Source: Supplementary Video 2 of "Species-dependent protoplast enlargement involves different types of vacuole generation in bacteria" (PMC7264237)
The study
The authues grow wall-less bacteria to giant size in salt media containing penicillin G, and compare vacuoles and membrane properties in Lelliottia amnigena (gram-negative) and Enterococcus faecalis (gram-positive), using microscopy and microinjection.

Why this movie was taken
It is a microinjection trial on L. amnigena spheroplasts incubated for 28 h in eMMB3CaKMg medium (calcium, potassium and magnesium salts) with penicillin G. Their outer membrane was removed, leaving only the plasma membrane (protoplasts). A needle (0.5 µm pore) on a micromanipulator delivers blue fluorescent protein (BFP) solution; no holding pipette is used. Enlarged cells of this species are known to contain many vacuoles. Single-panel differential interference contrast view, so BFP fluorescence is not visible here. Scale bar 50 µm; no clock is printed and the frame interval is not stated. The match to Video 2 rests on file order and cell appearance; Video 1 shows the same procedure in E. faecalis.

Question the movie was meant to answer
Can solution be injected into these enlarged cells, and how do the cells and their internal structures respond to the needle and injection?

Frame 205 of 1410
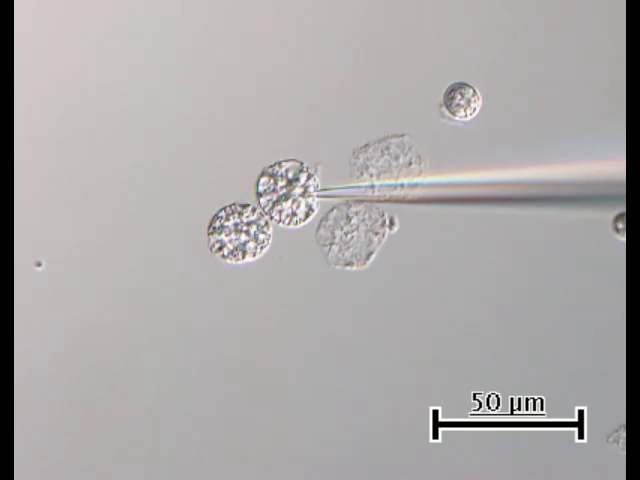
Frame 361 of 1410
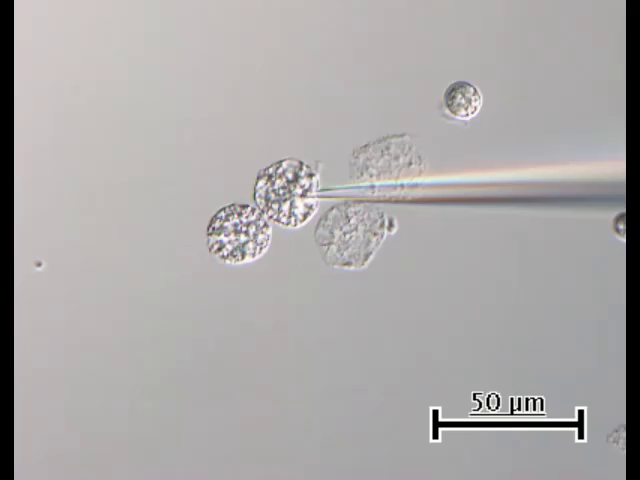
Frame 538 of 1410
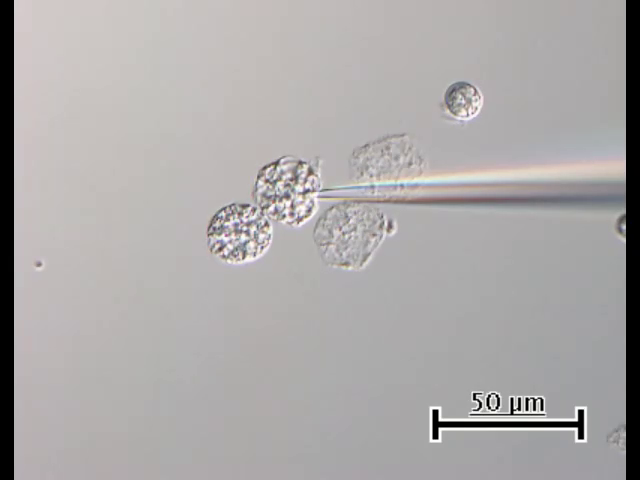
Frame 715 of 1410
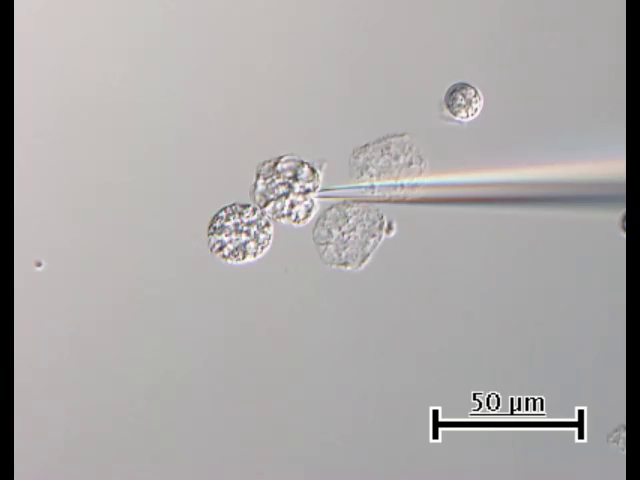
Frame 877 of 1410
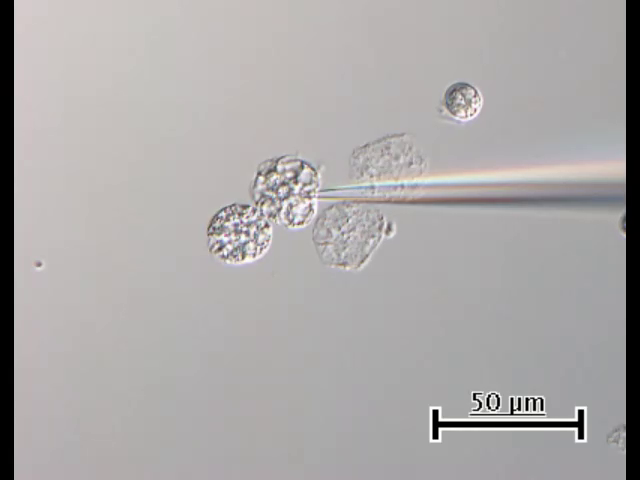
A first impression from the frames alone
Fine compartments are replaced by a few large, closely packed clear ones in the needled cell only. Seen: the dense granular interior becomes a foam of large clear compartments with flattened contacts, then nearly stops changing after about frame 1054. The neighbour keeps its fine texture. Inference: vacuoles merge or swell after membrane disturbance, leaked calcium or delivered solution. The plateau suggests that the trigger is exhausted or that packing is mechanically balanced. Flattening or refocusing could contribute, and only one cell was treated.

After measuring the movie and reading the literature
Needled giant bacterium shows large clear edge compartments
In one giant wall-less bacterium pressed by a needle, large clear compartments appeared around the edge within about half a minute while the one neighbour measured stayed nearly the same; the grainy centre was not lastingly replaced, and the cause was not tested.

What cannot be tested comes first: these files hold no sealed-needle or buffer control, no three-dimensional view and no labelled vacuole membranes. Cause and vacuole number are therefore open.

What is seen: one of one needled Lelliottia amnigena protoplast changed its internal look, and the one neighbour measured did not change comparably. Correlation with frame 205 fell to 0.37 by frame 538 and 0.21 by 1327 in the target, against 0.95 and 0.80 in the neighbour, whose sharpness was steady. Large clear compartments appear at the rim and make the outline lobed. Rim contrast falls about 14% against 3%. Projected area rises about 11% against 4%, but the mask is inflated and clipped at the needle, so this is weaker. Change slows after about frame 900.

What is not supported is lasting replacement of the fine interior. Core contrast and gradient hardly change. Some results lean the other way: the share of fine texture dips in mid-movie before recovering, and the smoothest part of the core becomes smoother. The centre looks granular when the needle leaves, but the neighbour's correlation drops then too, so those frames settle little. A step near frame 820 affects both cells. The change also starts before frame 205. Compression, rotation or focal depth probably contribute.

The best reading, about even odds, is swelling of vacuoles under the plasma membrane with cytoplasm gathered centrally. Fig. 7b shows such an end state, with BFP in the centre and BFP-dark rim vacuoles, though not provably in this cell. Fig. S10 shows a similar look in another cell, which then collapsed. The L. amnigena cell of Video 3 instead grew one compartment at the needle. That makes two of three needled L. amnigena cells. The authors place cytoplasmic delivery at 44 s, about frame 1320 if the movie runs at 30 frames per second, so most change came earlier. Contact, leakage and solution at the membrane cannot be told apart. Fusion was not seen but not excluded; calcium, exhaustion and packing balance are untested.

The nearest paper is the source itself. Fig. 7a prints this movie and shows the change, while the text read does not describe it; it does discuss vacuoles formed by the needle in both species. Searches found nothing closer. What remains new is a measurement in one cell: a modest new case of a known kind.

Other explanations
1. Compression, rotation or changed focal depth of the target (0.25, and likely a contributor). For: target appearance changes strongly when the needle lifts, a step near 820 affects both cells, the mid-movie core change partly recovers. Against: lobes distort the outline and remain at 1408; neighbour stays sharp (Laplacian variance 204-222), which excludes gross defocus but not a different depth within the target.
2. Vacuole fusion (0.15). No single merging event was seen in the windows viewed (481-550, 646-718), but this viewing had no positive control, and DIC does not resolve vacuoles well enough to count, so fusion is not excluded.
3. Needle-made invaginations filled with BFP solution, as in Fig. 8/Video 3 (0.07). Against: large vacuoles are BFP-dark in Fig. 7b; new compartments arise away from the tip.
4. Calcium-triggered fusion (0.03). Untested; calcium was not varied.
Plateau as trigger exhaustion or packing balance: untested.

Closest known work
PMC7264237 (opened; source, and the nearest). Same: needle or injection alters vacuoles in giant wall-less bacteria; Figs 7a and S10 picture this effect in L. amnigena. Left as new: only the measurement in one cell (timing, neighbour comparison, mostly before the stated 44 s delivery).
PMC7582836 (opened; review, same group). Vacuole growth with cell enlargement; no needle response in the passages read.
PMC11599563 (opened, matched passages). Water held in swelling vacuoles after hypotonicity in mammalian cells; no needle.
PMC7590531 and PMC6463199: abstracts in search results only, not opened; growth of E. faecalis vacuoles, and regeneration of E. coli giant protoplasts.

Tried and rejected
Central texture scale (spectrum, autocorrelation) as proof of coarsening: no sustained trend, a dip then recovery; target and neighbour already differ at the start. Low-SD area fraction: near zero everywhere, so uninformative. Gross defocus or drift before withdrawal as the whole cause: rejected by constant neighbour sharpness and small shifts, at most about 1.7 px per interval; depth change within the target is not rejected. Repeated frames: no zero-difference frames; regular 60-frame spikes are probably codec keyframes. Discrete merging: none seen in two windows, not a validated negative. Vacuole counting: not attempted, not resolvable in this DIC.

